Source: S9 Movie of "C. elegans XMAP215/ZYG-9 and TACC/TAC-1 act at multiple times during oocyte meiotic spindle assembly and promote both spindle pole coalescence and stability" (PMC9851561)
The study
The authors use fast-acting temperature-sensitive alleles (working at 15°C, inactivated at 26°C) and live imaging of oocytes inside whole immobilised worms, shifting temperature at chosen stages to ask when these two microtubule regulators are needed in oocyte division.

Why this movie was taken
It is one of the downshift experiments. A tac-1(or455ts) oocyte in meiosis I is kept at 26°C, then shifted to 15°C at the multipolar stage, before a bipolar spindle is established. Teal is GFP::TBB-2 (β-tubulin, microtubules); magenta is mCherry::H2B (histone, chromosomes). Single panel, 3D Imaris view from spinning disk confocal stacks (20 µm deep, 1 µm steps), one stack every 10 s. The movie includes a rotation of the 3D view, so not every frame is a new time point. A green sphere is an added marker for the downshift, not a structure. No clock is printed. Scale bar 1 µm.

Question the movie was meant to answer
How are microtubules and chromosomes arranged before the temperature is lowered, and what do they do afterwards during meiosis I?

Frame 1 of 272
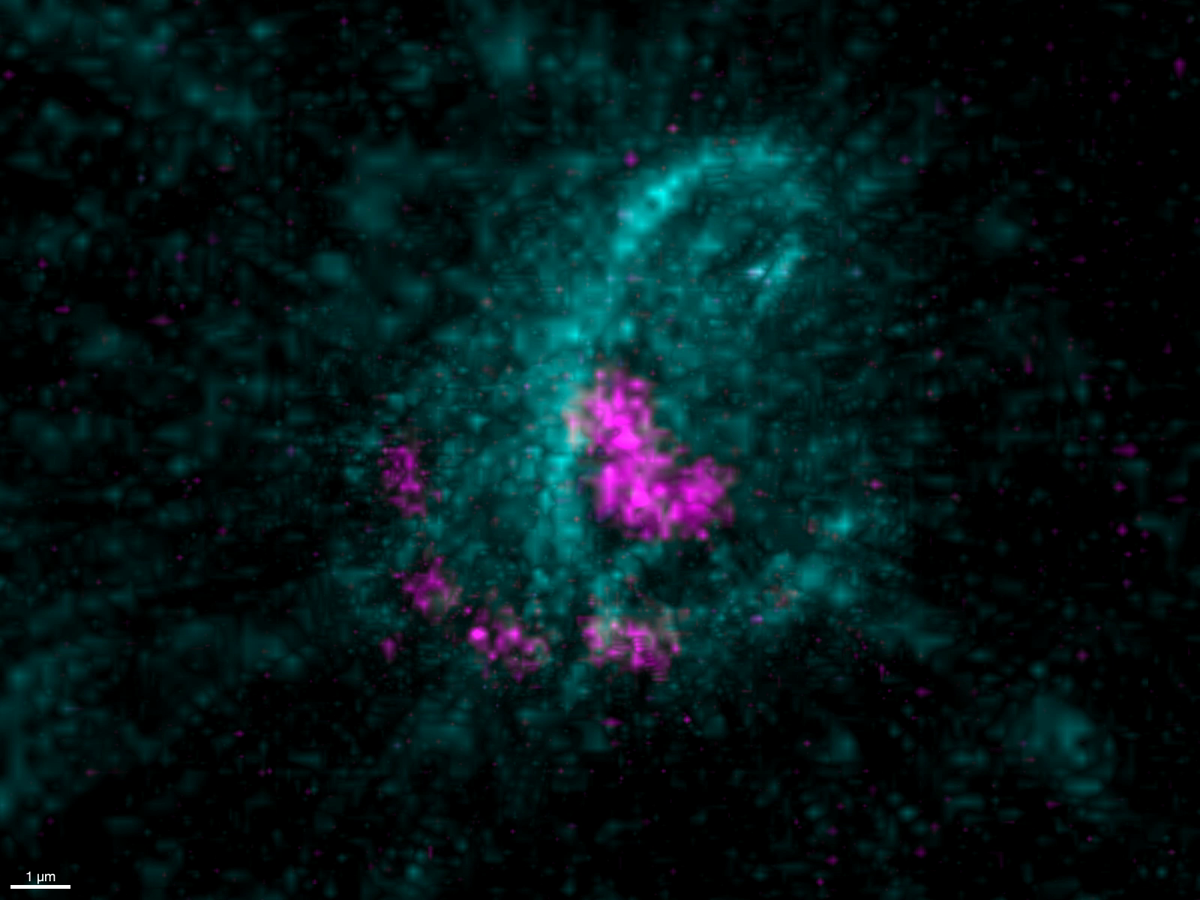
The oocyte is early in meiosis I, with no spindle axis yet, and is starting to assemble microtubules around its scattered chromosomes. C. elegans oocytes lack centrosomes. In other work, microtubules form a cage-like network just inside the disassembling nuclear envelope, then bundle into many small poles that coalesce into two. The six bivalents align between them, homologs separate, and one set leaves in a polar body. TAC-1 is a TACC-family partner of ZYG-9, the XMAP215-family microtubule regulator. Here tac-1(ts) is held inactive at 26°C, and the later shift to 15°C asks whether restoring TAC-1 at the multipolar stage can still rescue a bipolar spindle.

The H2B-marked chromosomes occupy a region roughly 6 µm across: one large central mass, probably several bivalents overlapping in the projection, and about four smaller bodies along one side, consistent with six bivalents still spread through the former nuclear space. Tubulin is mostly a weak haze over this region, with one curved band running past the central mass and a short separate bundle nearby. I see no focused poles or metaphase plate, so this is probably the cage stage, before the multipolar stage. A single frame cannot distinguish normal early assembly from a defect caused by TAC-1 loss.

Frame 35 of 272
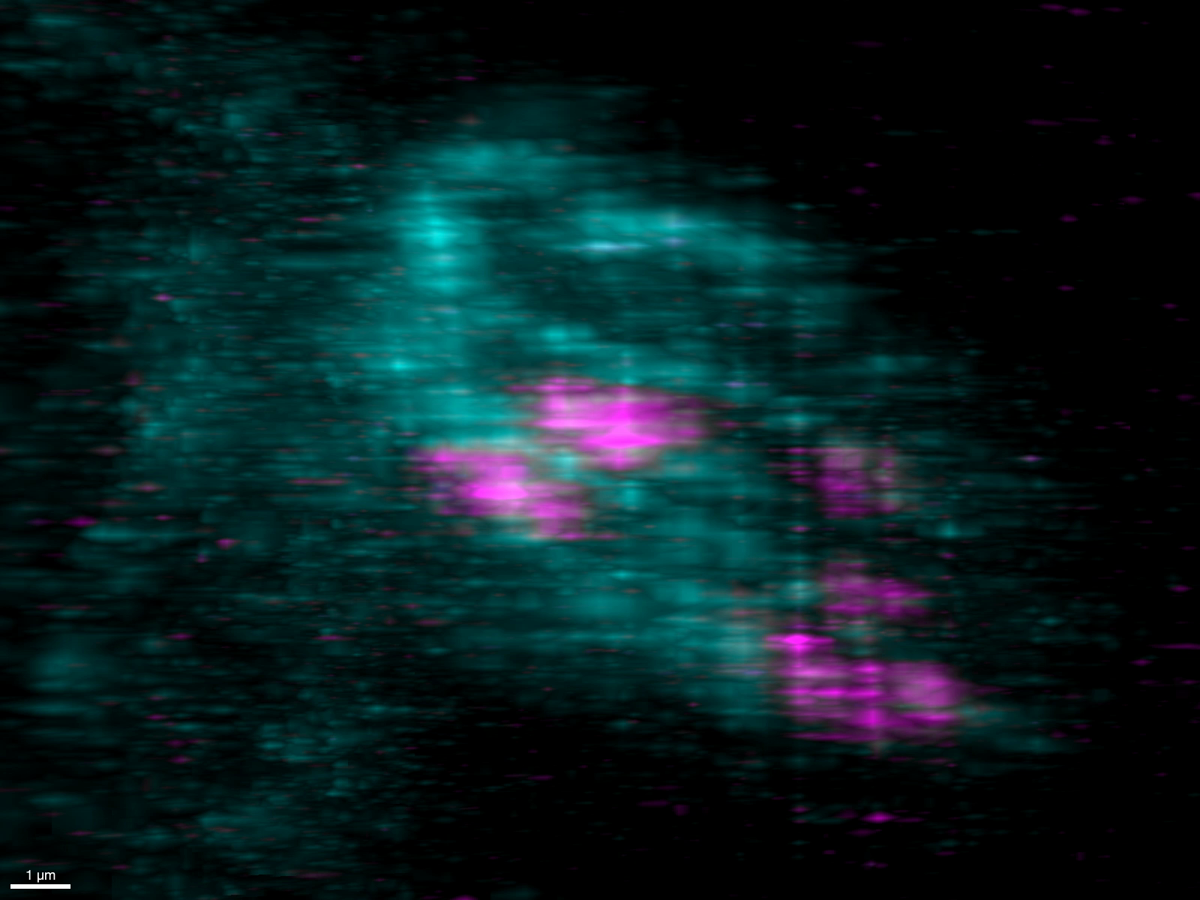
The oocyte's chromosomes and microtubules do not change here: the 3D view is turning around one stack, so the apparent rearrangement is not spindle movement. The turn does clarify the starting state. The central H2B mass separates into two adjacent bodies, and with about four more spread along one side, the count fits six unaligned bivalents.

The bundle I called separate joins the curved band, forming one hooked arch that arises beside the central pair and bends into a region without chromosomes. From the base of the arch, thinner bundles splay past the central pair toward the outlying bivalents, so they run through the space the chromosomes occupy rather than only around it. There are no two opposed poles, which fits the cage stage. In the study's control oocyte most cage bundles form a shell around the bivalents, and in other work knocking down ZYG-9 or TAC-1 lets some pass through the interior (PMC7328010). An abnormal cage caused by TAC-1 loss therefore fits, though a cage that is simply incomplete could look similar. No downshift marker is visible, so this is still the 26°C state.

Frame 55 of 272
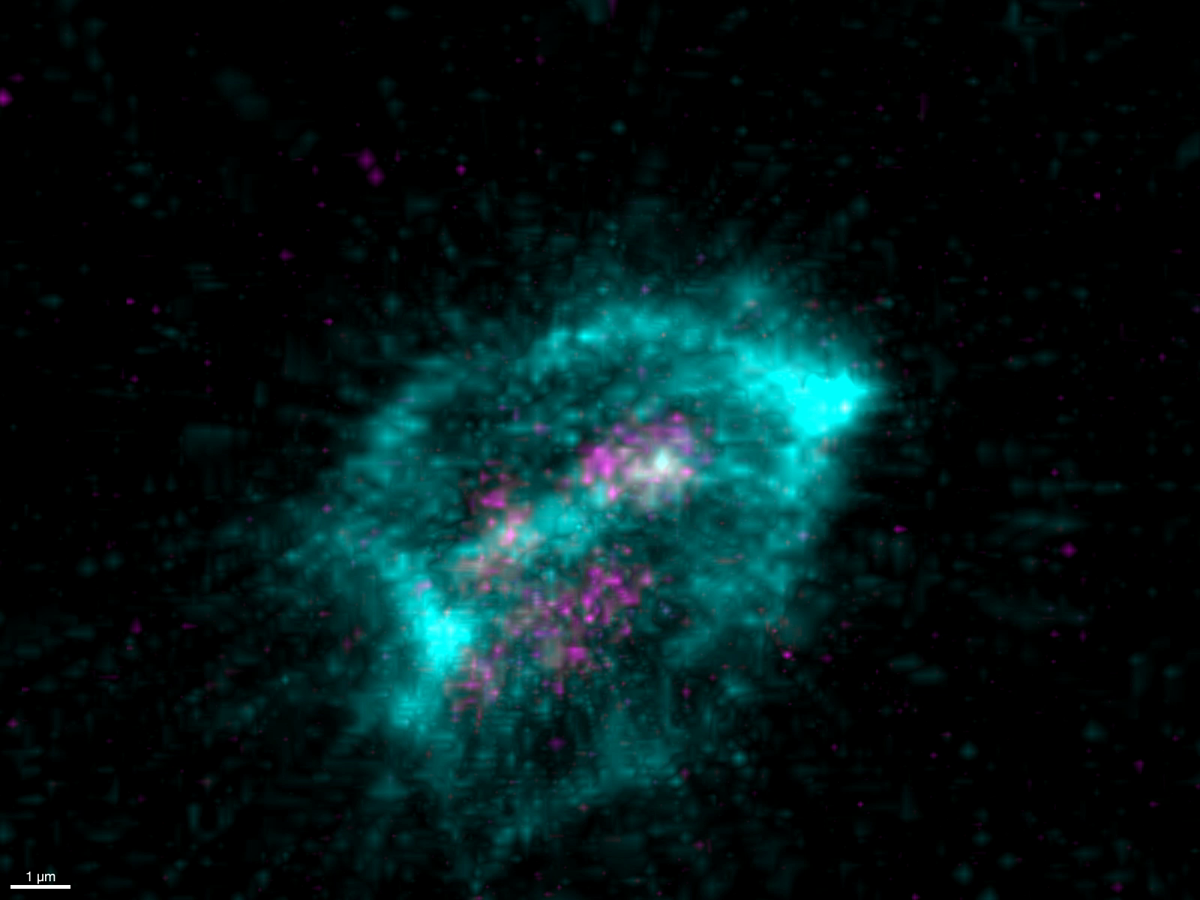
The oocyte rapidly builds a microtubule cage around its bivalents, but some bundles run through the middle instead of staying at the rim. Once the view stops turning, GFP::TBB-2 climbs steeply over the first two or three stacks, about half a minute, first along the arch and then around a rim about 8 µm across. H2B brightens only slightly and the bivalents keep their layout, so this is real assembly. The rim brightens at three sites; by the end two stand out, about 7–8 µm apart on either side of the bivalents, while the third has faded into a band. It may have merged with its neighbour or dispersed.

A strong strand crosses the interior between two rows of H2B bodies. In the study's 26°C control the rim also forms quickly, but its bundles stay mostly peripheral, and in other work losing ZYG-9 or TAC-1 lets bundles cross the chromosome space (PMC7328010). With no downshift marker visible, TAC-1 loss probably explains the strand: the cage can form without full TAC-1 function, but is not confined to the periphery. The foci suggest that the multipolar stage is starting. They need not be final poles, and there is no metaphase plate.

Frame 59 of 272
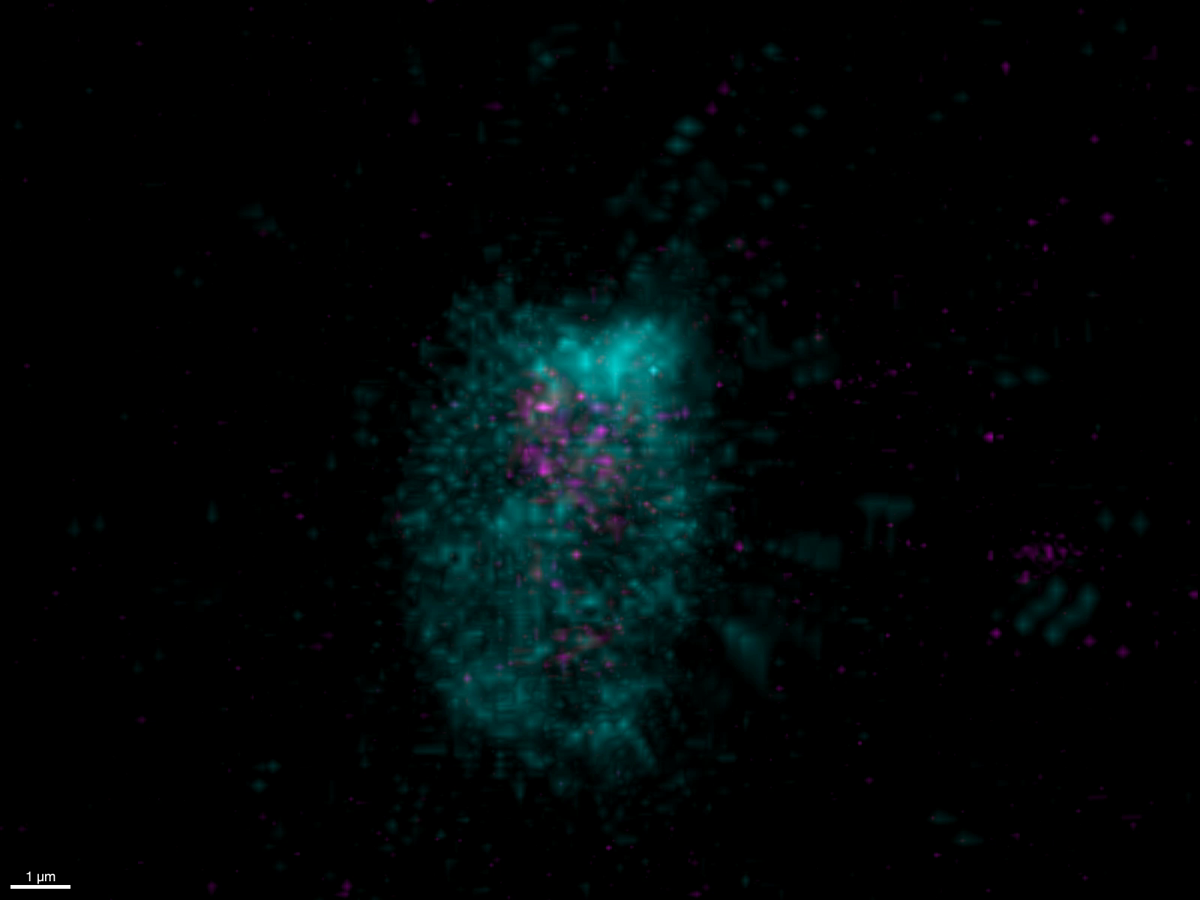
The oocyte keeps one concentrated microtubule focus while the rest of its array loses definition, so bipolarity is still not established. One GFP::TBB-2 focus persists, though it broadens into a bent band and then dims. The opposite focus, distinct at first, spreads into a diffuse patch within a few frames. The array also narrows from about 7 to 5 µm, with its long axis still near 8 µm. H2B bodies remain spread over about 5 µm, most beside the surviving focus and a few near the far end, with no metaphase plate.

Unstable early poles that form and disperse would fit, and missing TAC-1 could weaken them, but part of this is probably optical or positional. H2B dims along with tubulin, and chromosomes would not lose histone this fast, so the fading alone does not show microtubule disassembly. The array may have tilted, or moved out of good focus. No downshift marker is visible, so I cannot credit restored TAC-1. The earlier pair of foci now looks less like a pair of committed poles.

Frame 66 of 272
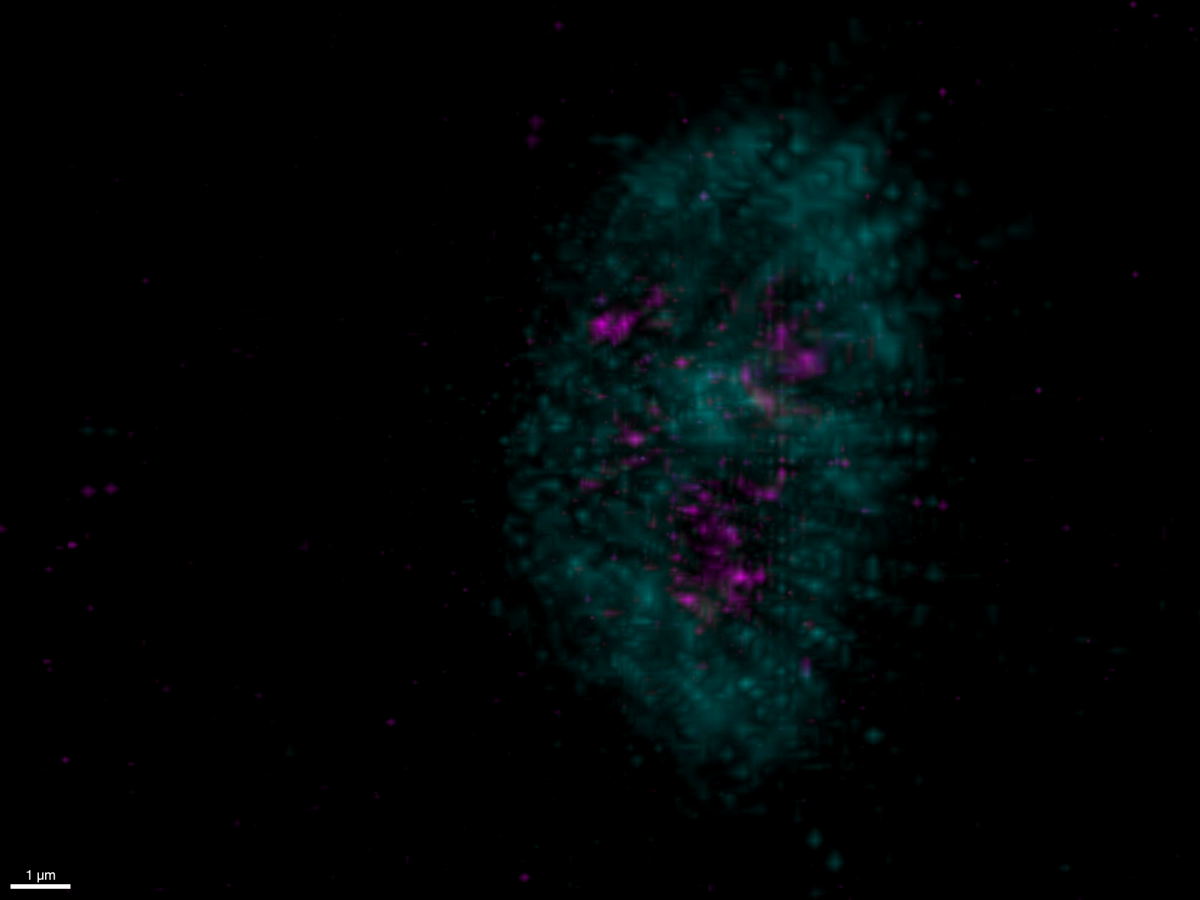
The oocyte still has a multipolar or poorly organised array: tubulin keeps gathering at its two ends, but neither end holds a compact pole. The end that had looked diffuse regains a bright, curved bundle around a chromosome-poor pocket, about 8 µm from the opposite focus. Both then dim, leaving broad tubulin caps and a patch among the bivalents. That recovery corrects my suggestion that the far focus was dispersing; its earlier fading was probably at least partly optical.

The H2B bodies now resolve into roughly three groups spread over 5–6 µm, so the bivalents remain uncongressed, with no metaphase plate. Weak pole coalescence without TAC-1 could explain this, but so could a normal stage before bipolarity. The array's apparent length swings between about 9 and 12 µm as the whole structure shifts, probably from worm movement or tilt, so I do not read this as spindle elongation. No downshift marker has appeared, so recovery of TAC-1 cannot be inferred.

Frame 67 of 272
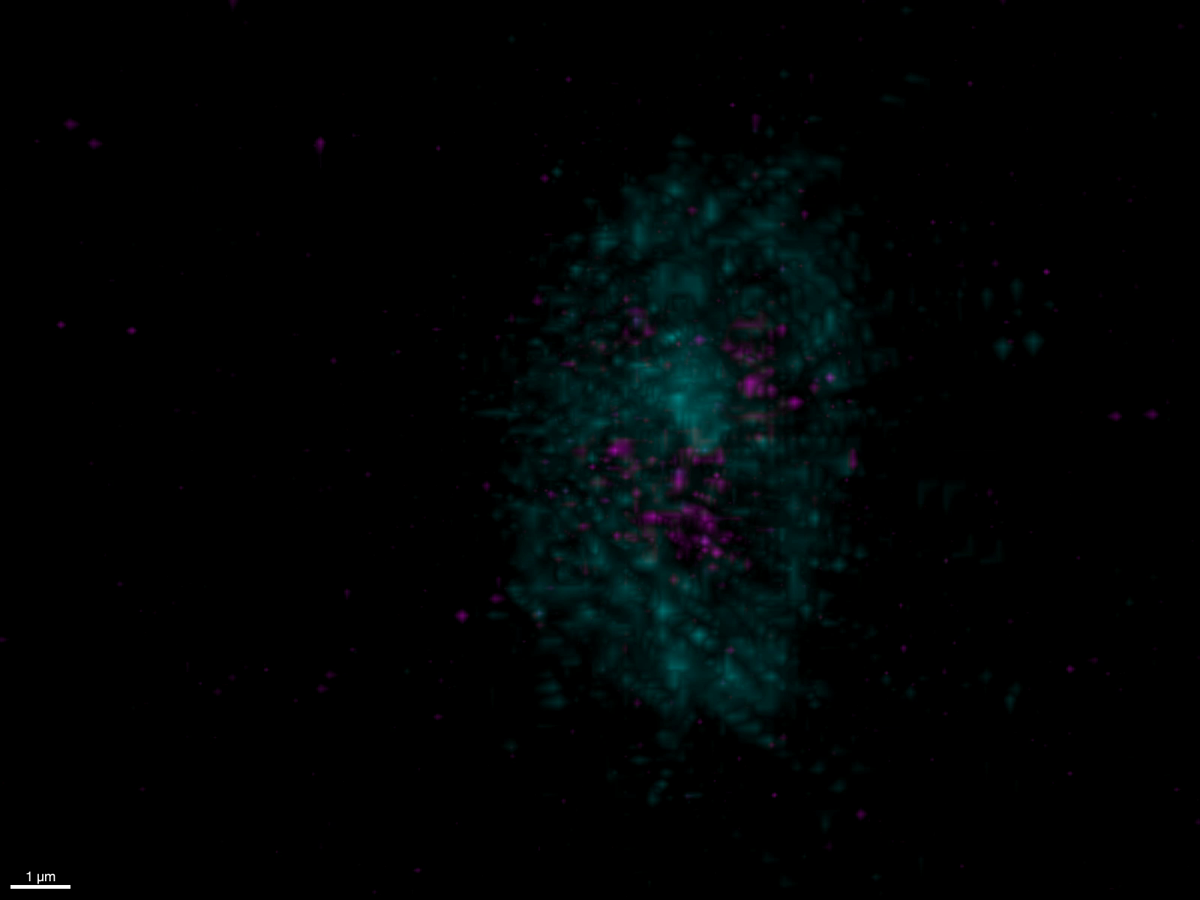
The oocyte shows no clear step toward bipolarity. Its bivalents still lie in about three scattered groups, with a tubulin patch 1–2 µm across between them. That patch was already present one frame ago in nearly the same place, but it is now the brightest GFP::TBB-2 feature because the tubulin caps at the two ends have faded into speckle. The microtubules there may be bundles running between or alongside bivalents, or a small internal focus. With no matching partner and no metaphase plate, I would not call it a pole.

The overall array remains roughly 10 µm long and 6 µm wide, so I see no collapse or contraction. H2B also breaks up and dims, as it did earlier, which points to weak signal or focus loss rather than microtubule disassembly within one frame. The caps' greater fading could be real turnover, but this frame cannot establish that. With no downshift marker, TAC-1 is presumably still inactive.

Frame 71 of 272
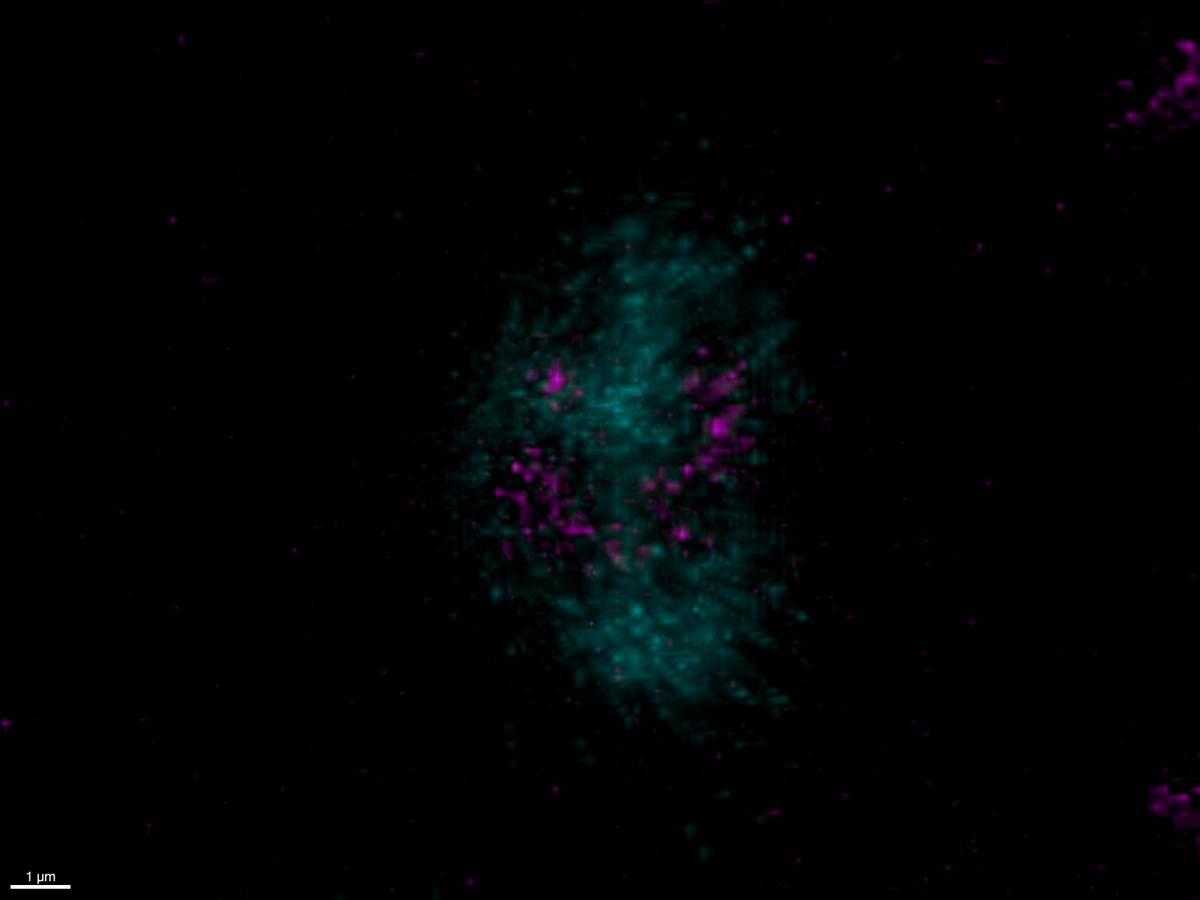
The oocyte is gathering part of its microtubule network along the array's long axis, but has not yet made two compact poles. The internal GFP::TBB-2 patch weakens, then reappears as the brightest part of a band reaching one end of the array, while tubulin at the opposite end regains a broad cap. I earlier raised the possibility of a small internal focus; a longitudinal bundle now fits better. Crosslinking and motor sorting could be extending it, though tilt could also bring an existing bundle into view, and H2B brightens too in the last frame.

The bivalents flank this band in an open horseshoe about 4 µm across. That fits the side-on contact between chromosomes and microtubule bundles known from other C. elegans oocyte work. The two flanks are not separated homologs, since no metaphase plate has formed. H2B bodies appearing well outside the array, without tubulin, are probably neighbouring nuclei. With no downshift marker, any ordering here presumably occurs with TAC-1 still inactive.

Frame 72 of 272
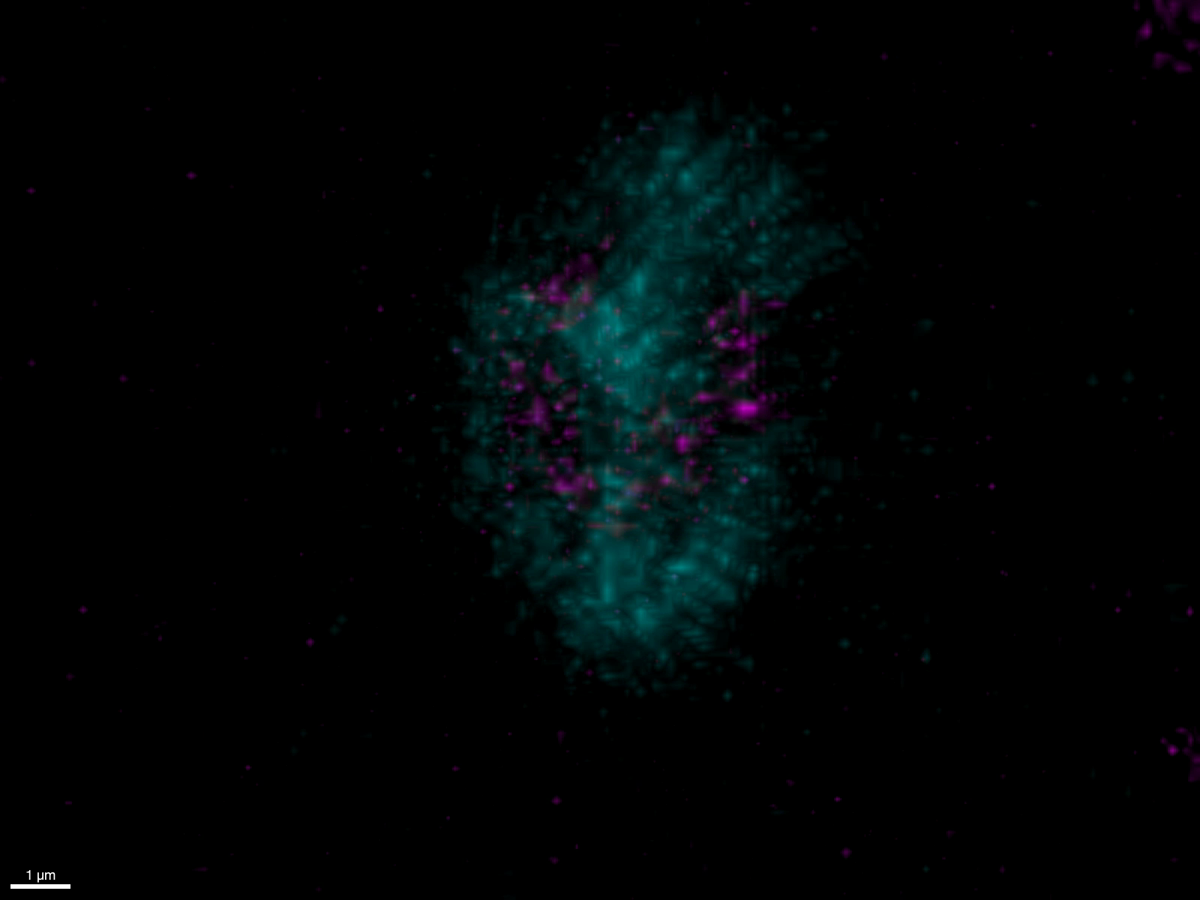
The oocyte keeps its bivalents spread around an internal microtubule band and makes no clear step toward bipolarity. GFP::TBB-2 is still strongest within the open horseshoe of H2B bodies, which remains about 4 µm across. From there the band fans obliquely into one end of the array, and a thinner strand runs from the base of the horseshoe into the opposite cap. The band's reappearance strengthens my reading of a longitudinal bundle rather than a small pole. Both ends are still broad, as expected if microtubules are bundled but their ends are not yet gathered, whether through TAC-1 loss or simply because it is early.

The array measures about 10 µm long, slightly more than in the last frame, but this is within its earlier swings. The neighbouring H2B bodies shift by almost 1 µm in the same direction as the array, so much of the displacement is probably worm movement, not spindle migration. No downshift marker is visible, so TAC-1 is presumably still inactive.

